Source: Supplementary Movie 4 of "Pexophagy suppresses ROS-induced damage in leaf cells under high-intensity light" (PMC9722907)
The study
The authors use Arabidopsis thaliana plants, wild type and mutants in autophagy (ATG) genes, to examine how leaf cells handle their peroxisomes under different light intensities, mainly by confocal imaging of fluorescent markers in leaf mesophyll cells.

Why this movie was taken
It is part of the description of the atg7(p4) mutant, which lacks a working autophagy gene, after adaptation to normal white light (100 μmol m−2 s−1). Green is GFP-PTS1, a GFP carrying a peroxisome targeting signal, so it reports peroxisomes; magenta is chloroplast autofluorescence. Single panel, confocal laser scanning microscopy. White arrows were added by the authors to mark green structures of interest. The printed clock runs from 00:00 to 01:30 (apparently min:s) over 10 frames, about 10 s apart; the legend instead says every 5 s for 250 s, so the interval is unsure. Scale bar 10 µm.

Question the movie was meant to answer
What shapes do the peroxisomes have in atg7 mutant leaf cells in the light, and do their shape and position change over time?

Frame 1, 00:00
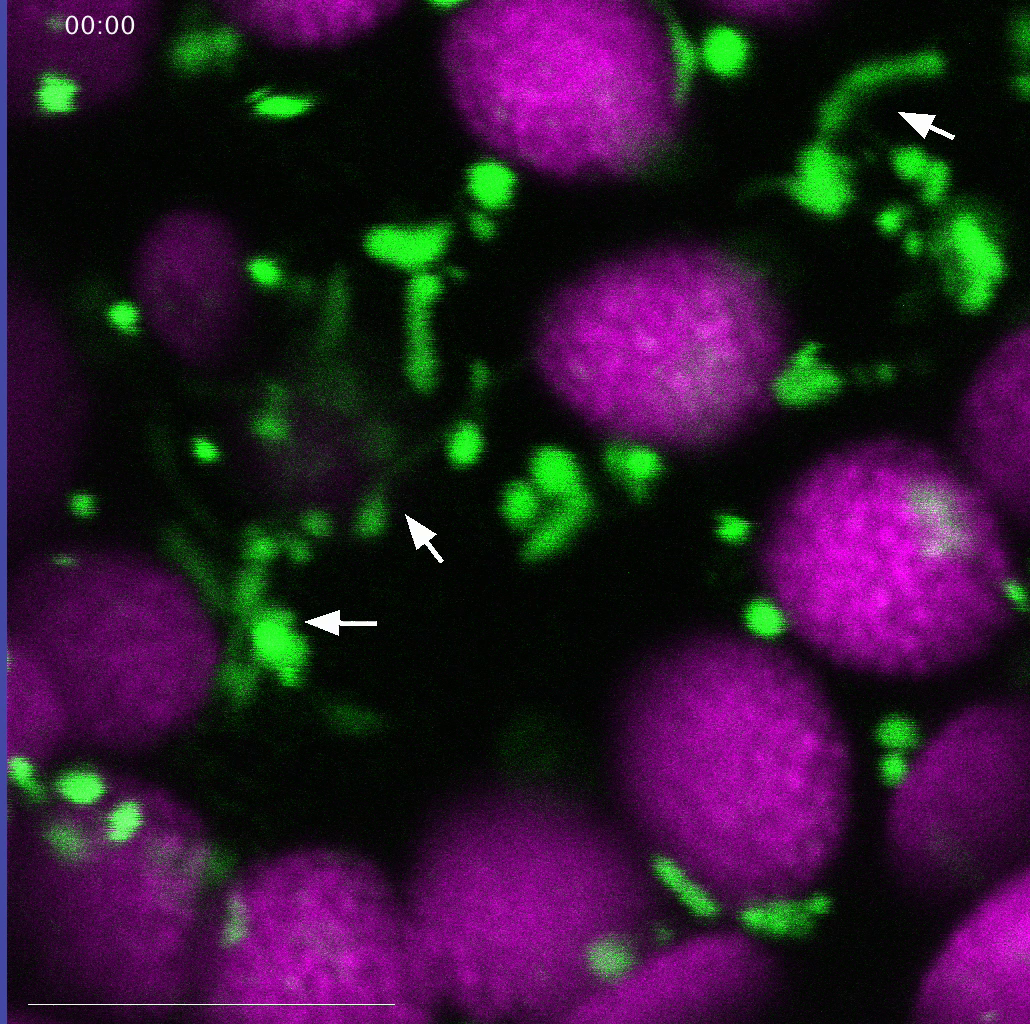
These are leaf mesophyll cells, where peroxisomes work beside chloroplasts. During photorespiration, chloroplasts export glycolate; peroxisomes oxidise it, and their catalase destroys the H2O2 produced. GFP-PTS1 is imported into the peroxisome matrix, so it outlines each organelle's lumen. From other work, plant peroxisomes travel along actin with myosin, elongate and divide through PEX11 and DRP proteins, and can extend and retract thin tubules called peroxules within seconds, especially under reactive-oxygen stress (PMC4740372). ATG7 activates ATG8 and ATG12 for conjugation, so without it pexophagy should fail; atg2, atg7 and atg18a mutants were found through their aggregated peroxisomes, which in atg2 are highly oxidised (PMC3986517). The movie asks what shapes this retained population takes, and whether they are stable.

Already the population is mixed. Round peroxisomes of roughly 1 µm, some pressed against chloroplasts, coexist with rods and clumps. At one arrow a curved tubule about 4 µm long rises from a bright body in a cluster, and the same body sends a thin, faint process about 1.4 µm long the other way. At another arrow a compact mass beside a chloroplast, with beads and faint tubules around it, looks like an aggregate. At the third a fine strand runs between two bodies, perhaps a peroxule. One optical section cannot separate touching organelles from a single irregular one. Import is evidently working, since GFP is concentrated in the organelles. Movement cannot be judged yet.

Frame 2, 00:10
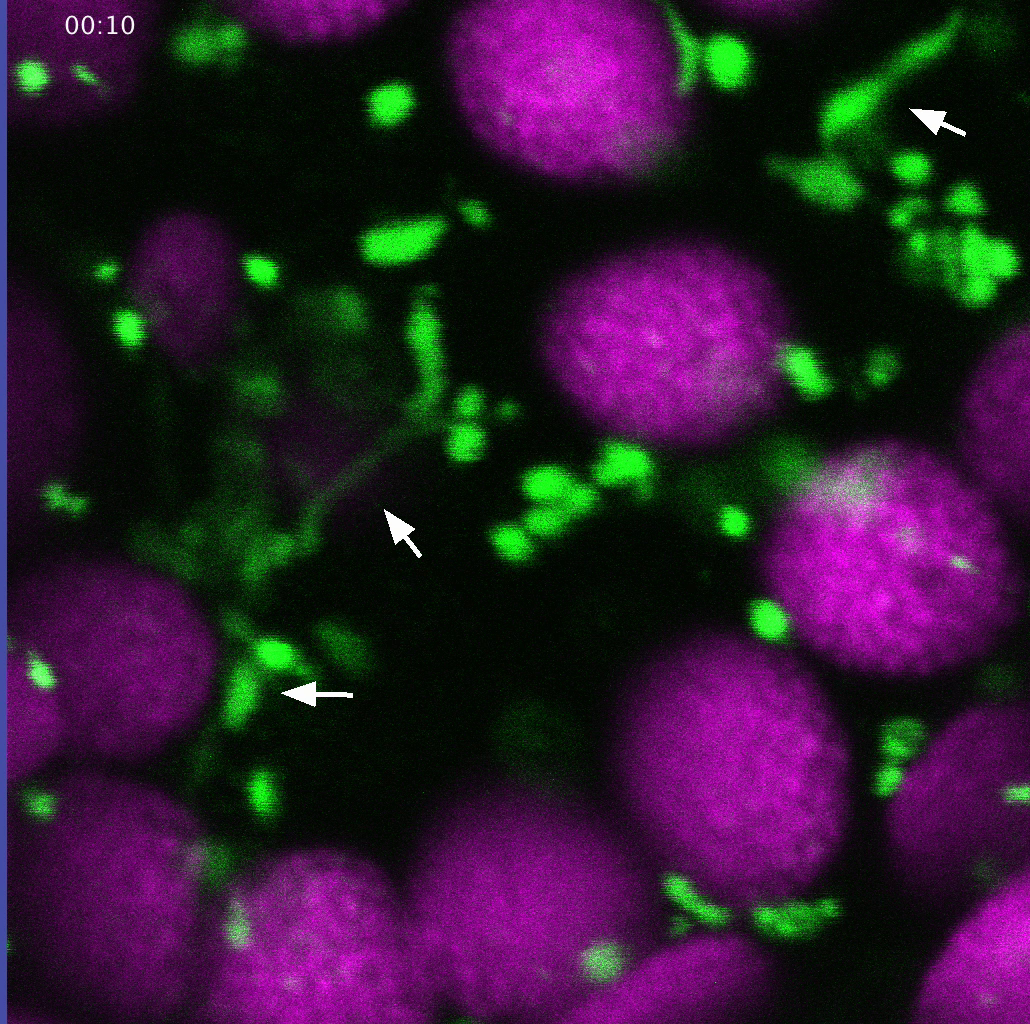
The peroxisome aggregate beside the chloroplast loosens within about 10 s: its compact mass gives way to a rounded body, a rod and other pieces, with faint tubules reaching out above and below. The chloroplasts do not shift, so this is not tissue drift. Myosin-driven transport on actin probably supplies the force, though neither is labelled. The curved tubule in the other cluster has straightened into a tapered form with a bright, swollen base, while the body it rose from has dimmed, which suggests that matrix has moved into the tubule if they share a lumen. That body's process on the opposite side is now shorter, under 1 µm, but thicker and brighter, as a peroxule partly drawn back would be. The faint strand is clearer, about 4 µm long, and seems to meet the foot of a rod, which strengthens the peroxule reading; it may have extended or merely come into focus.

The central clump has opened into a looser chain, so its members are at least partly separate organelles rather than one fused mass. Several peroxisomes touching chloroplasts hardly move, consistent with tethering. Loss of ATG7 has therefore not frozen this population.

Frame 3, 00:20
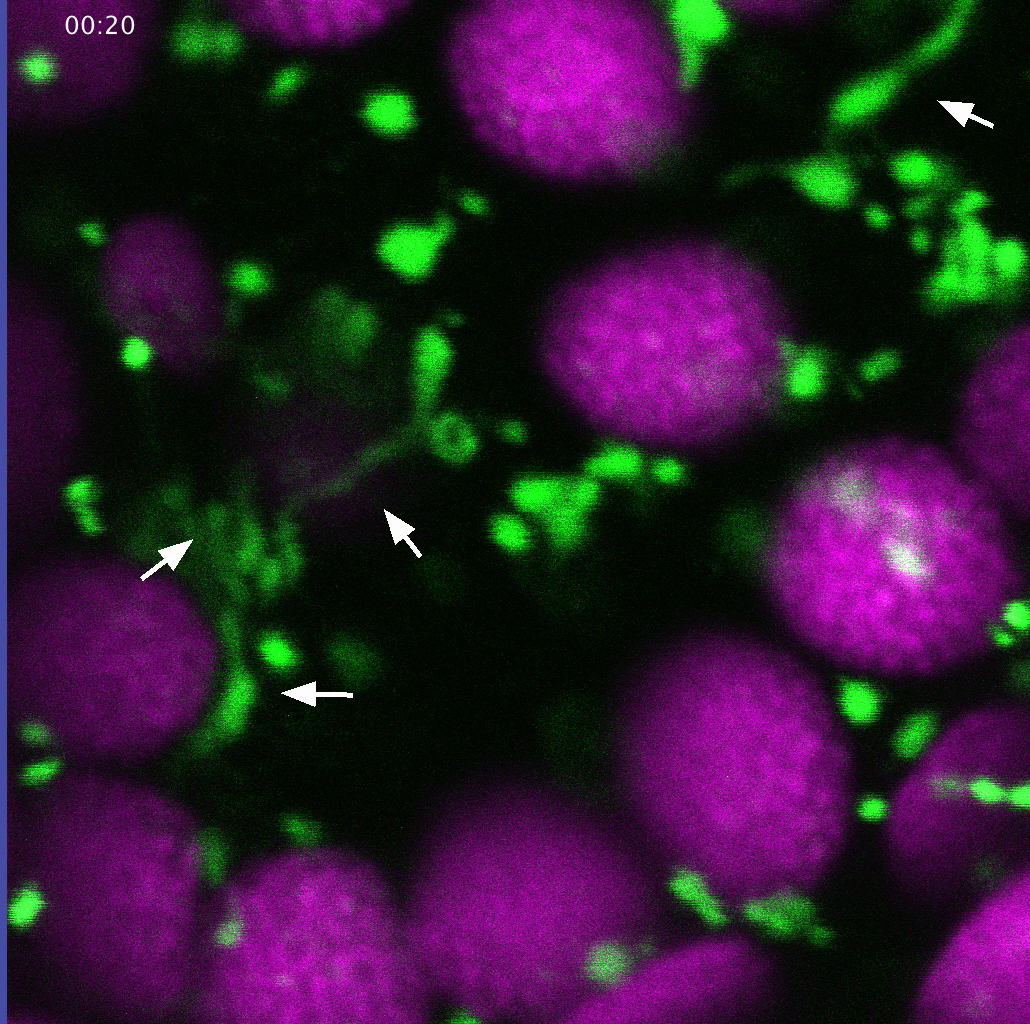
One member of the loosened aggregate is now drawing out into a peroxule-like shape: the rod beside the chloroplast has become an elongated body with a thin tubule at each end, one reaching into a loose mesh of faint tubules at the new arrow and the other trailing along the chloroplast. The strands of the mesh may cross rather than join. The faint strand runs smoothly from the narrowed foot of another rod, whose far end has swollen, so a peroxule extending from that body is the better reading. In the other cluster the basal body has sent its thin process out again, from under 1 µm to about 2 µm, so that process both shortens and extends. The tapered tubule has shifted along its own axis and its link to the basal body is dimmer. Actin-myosin pulling is a likely cause.

A ring now sits by the rod's foot: perhaps a peroxisome whose core excludes GFP, or a curled tubule. The central clump has tightened again, so its opening was temporary. The round peroxisome between two chloroplasts has left, so chloroplast contact there was not lasting tethering.

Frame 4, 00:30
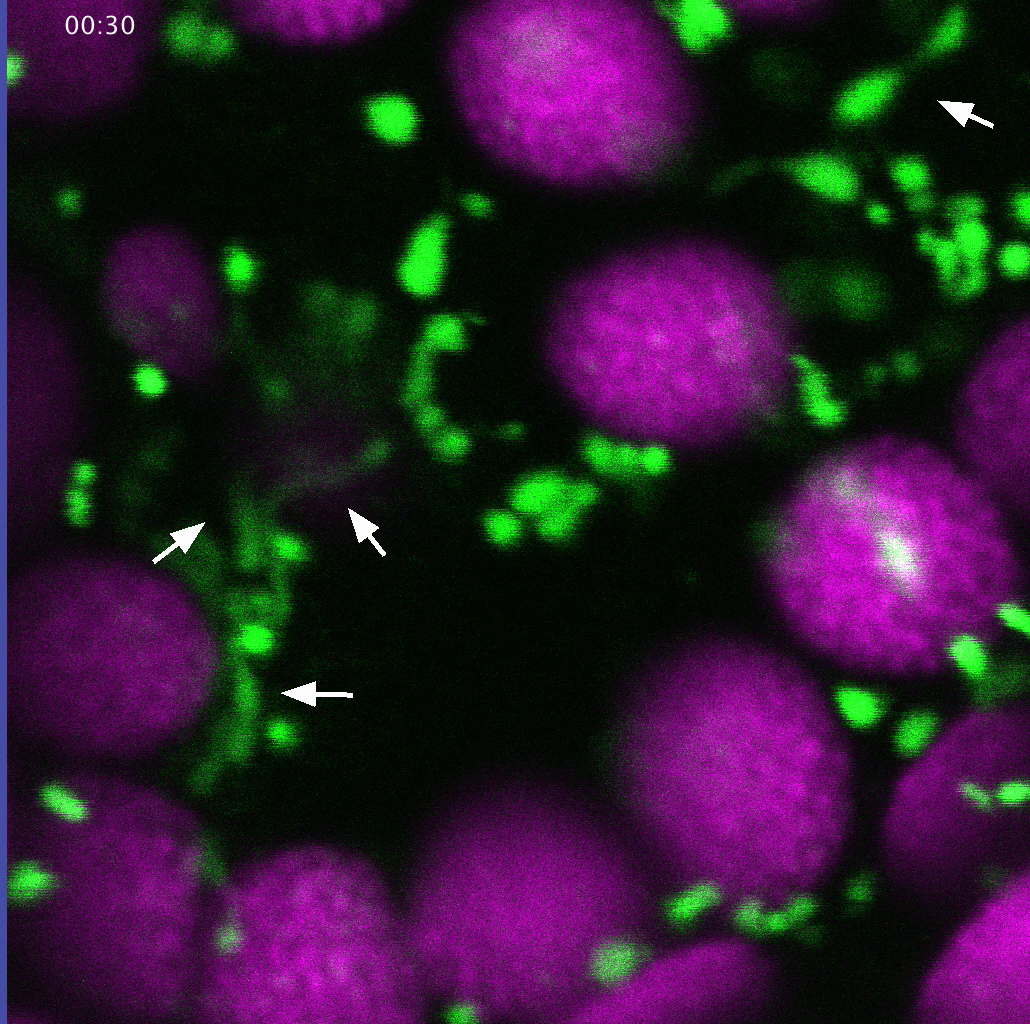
The tubular peroxisomes are stretching and pinching along their length. In the upper cluster the tapered tubule has narrowed in the middle into two swellings joined by a faint neck, and its link to the basal body has almost vanished, so the swollen part looks nearly isolated at both ends. In other work, such constrictions precede division by PEX11 and DRP proteins, but faint signal still bridges both gaps, and matrix flow or narrow parts leaving focus could look the same. Beside the chloroplast, the elongated body from the aggregate has grown longer, thinner and dimmer, as expected if its matrix is being spread along a tubule.

The faint strand now ends in a small swelling about 1 µm short of the former rod, while its other end still meets the mesh. It may have retracted or broken, but my reading of it as a peroxule from the rod is weaker: it may belong to the mesh and only have touched. The rod has become a beaded arc ending in a filled body where the ring was, so the ring was short-lived in this plane.

The basal body keeps its process, about 2 µm long, and the central clump persists, so motility and clustering coexist without ATG7.

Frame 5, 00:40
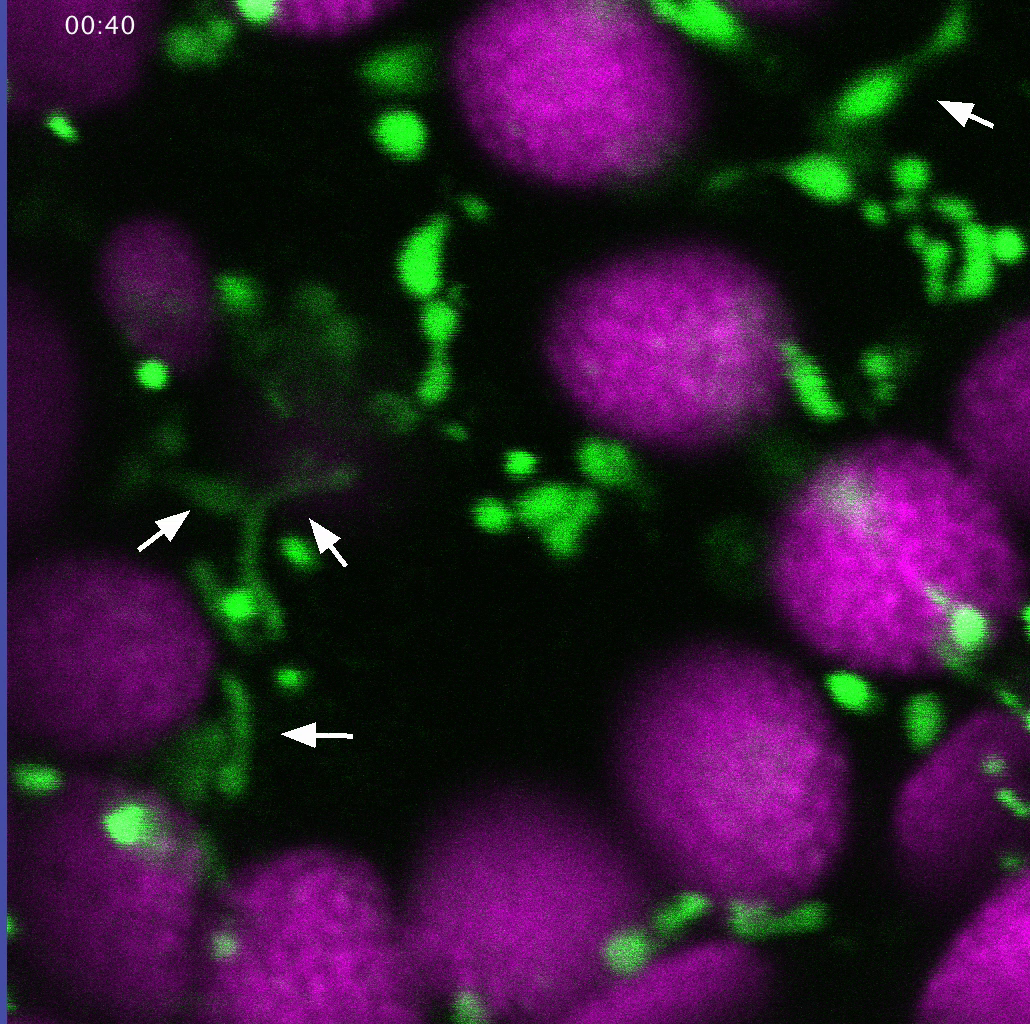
The dim peroxisomal mesh beside the chloroplast has resolved into a branched, Y-shaped tubule: a stalk rises from around the bright round peroxisome and forks into the faint strand and a broader arm. This supports the strand belonging to the mesh, since its free tip has drawn farther from the beaded arc. A shared lumen is likely but unproven, because overlapping tubules could mimic a fork. The elongated body below, which had seemed continuous with the mesh, now lies clear of it as a thin, curved tubule with a swollen lower end. Its continued thinning and dimming fit a peroxisome drawn out into a tubule; it may only have touched the mesh, although fission or a link leaving focus is possible.

In the other cluster, signal is returning between the tapered tubule and its basal body, so that gap was not a completed division. The tubule's mid-length neck remains thin but unbroken. The beaded arc has straightened and shortened in this plane, while the central clump persists. Without ATG7, these peroxisomes still remodel within seconds, probably through cytoskeletal pulling.

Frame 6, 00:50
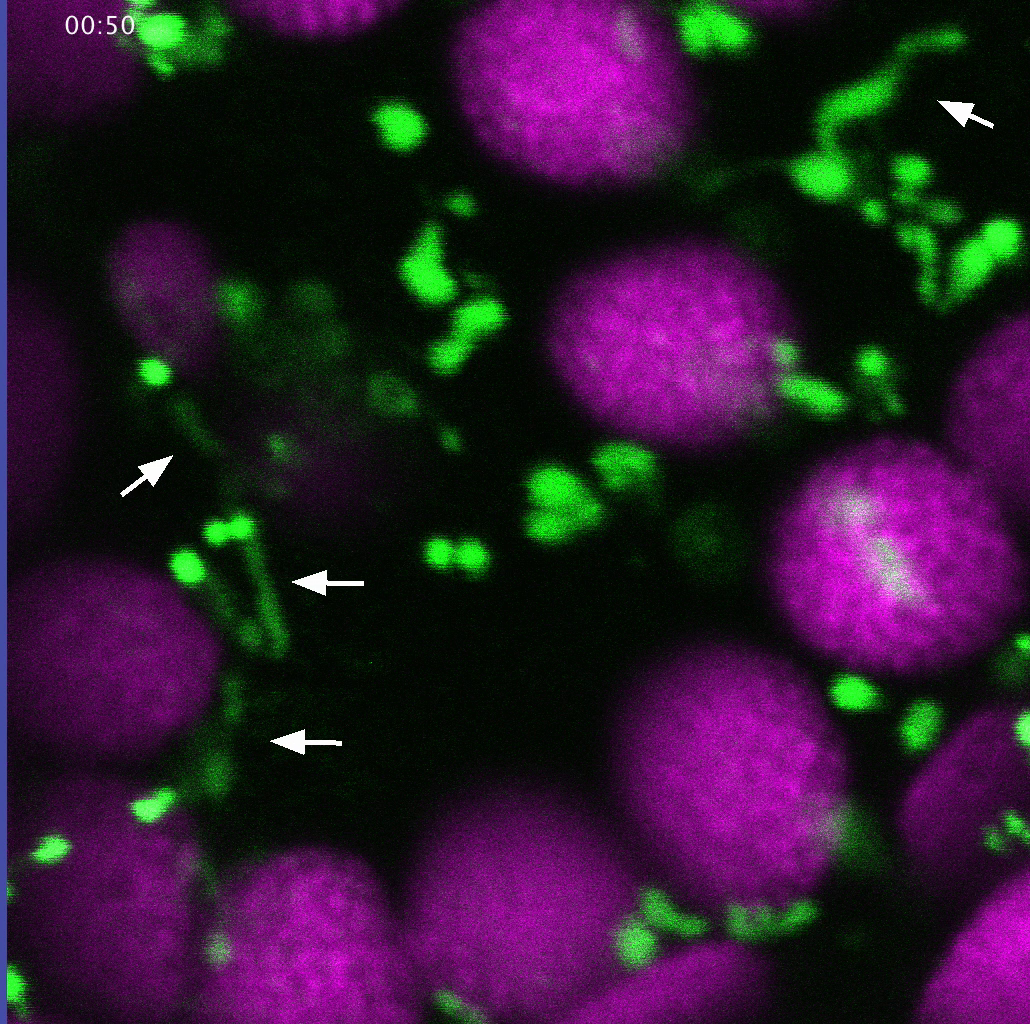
The branched peroxisomal tubule has lost its visible arms, so the fork did not last. Its stalk persists as a straight tubule roughly 3 µm long, and two bright bodies now sit at its upper end, where the fork had been. The broader arm lies apart as a faint tubule and the fine strand is reduced to dim spots. Retraction of the arms, crossing tubules sliding apart, fission and loss of focus would all fit; nothing here decides between them. The round peroxisome at the stalk's foot has moved off and the stalk remains, so it was probably only touching; a second tubule runs almost parallel.

The formerly necked tubule is now one continuous, sinuous process, and its link to the body at its base is bright again, so neither narrowing led to division. The central clump keeps its core, but its two small neighbours are gone and a touching pair lies about 2 µm away, probably the same peroxisomes. Without ATG7, clusters can thus combine a persistent core with loosely held, mobile members.

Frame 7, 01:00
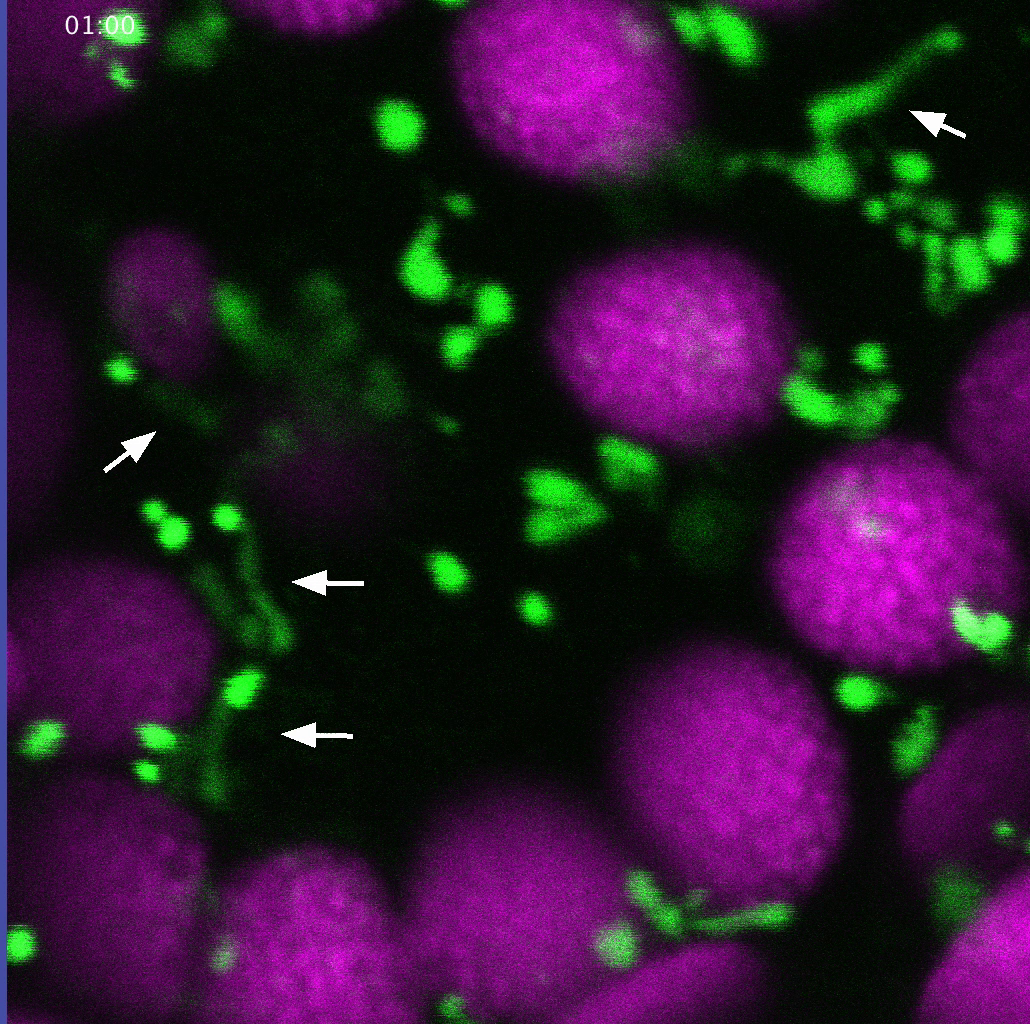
The bright, compact peroxisomes move while the long, dim tubules largely hold their places. Both near-parallel tubules beside the chloroplast persist, the stalk now bent. One bright body has left its top and the round one has left its neighbour's end; a touching pair, probably the same two, now lies only about 1.5 µm from the stalk. A faint strand again curves away from the stalk's top, so the lost arm may not have broken off there. A bright body sits at the upper end of the lower tubule, which looks more continuous. Such turnover suggests passing contacts rather than fixed parts of one organelle; actin-myosin transport could bring them together. The tubules' dimness may mean thin lumens, matrix spread along them, or partial defocus.

The touching pair near the central clump has separated to about 2.6 µm, centre to centre, mainly because one member moved away. Since two small separate peroxisomes had left the clump, loosened contact fits better than fission. The two-lobed body near the beaded arc's former place has also become two round ones, which could be either. The clump's core remains.

The tapered tubule has straightened, while its basal body's process is beaded yet still attached. Without ATG7, persistent tubules thus coexist with mobile peroxisomes.

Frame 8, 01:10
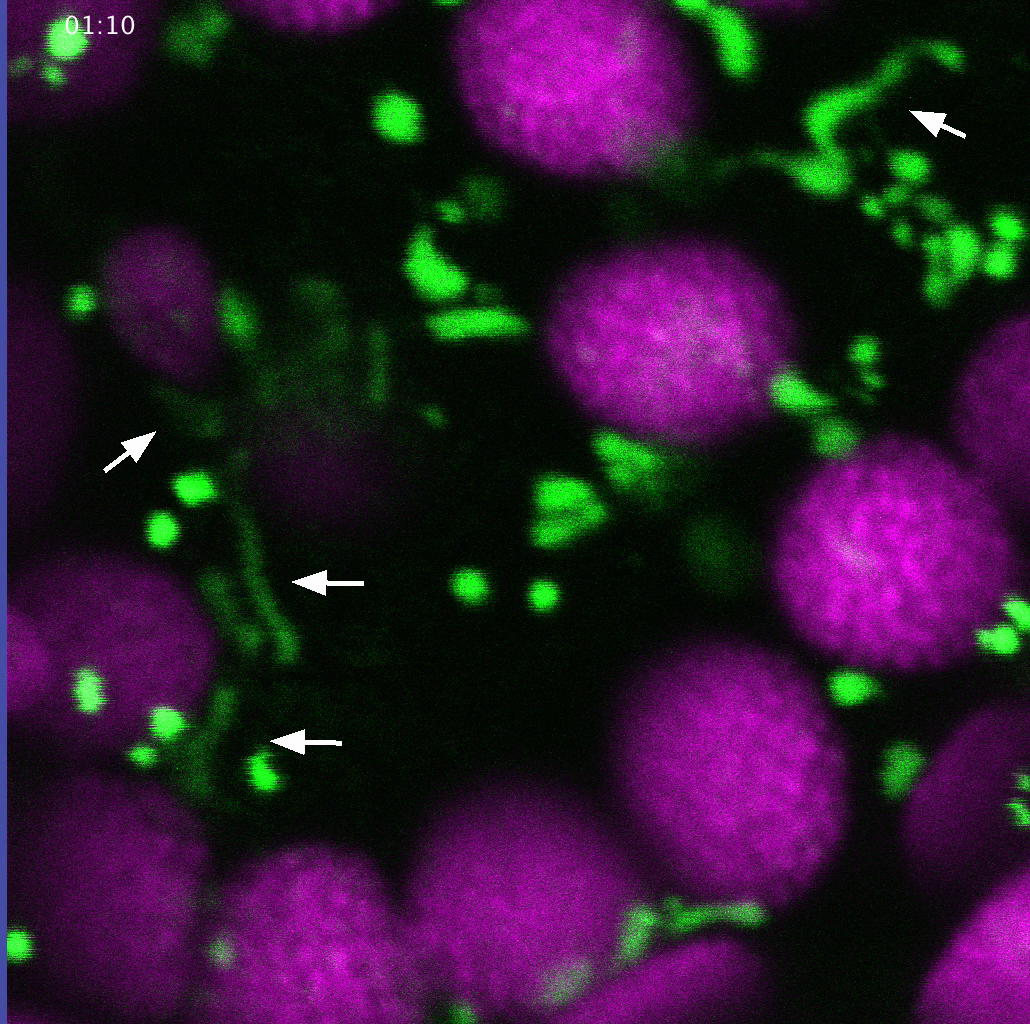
The mobile peroxisomes have let go of the nearly stationary tubules, though not all have gone far. The bright body has left the stalk's upper end, but two bright peroxisomes still lie within about 2.5 µm to the side of it; the lower tubule's bright partner has gone too. Each tubule, like the stalk's near-parallel neighbour, keeps its place. Uncovered, the stalk can be followed for about 4 µm, with faint beads beyond, so part of its length had been hidden or out of focus. This strengthens the reading of passing contacts between separate organelles, probably carried by actin-myosin. A crescent-shaped body about 2 µm from the lower tubule may be its former partner, but the two cannot be matched with confidence.

The two round peroxisomes that had come from a two-lobed body have been replaced by one smooth rod about 2.5 µm long. The rod has nearly the same area as the two together, so they have probably come back into line, without this showing fusion. This weakens completed fission as the explanation for their separation.

The tapered tubule bends again and remains continuous with its basal body, whose process is smooth once more, so its beading was reversible. The central clump's core persists.

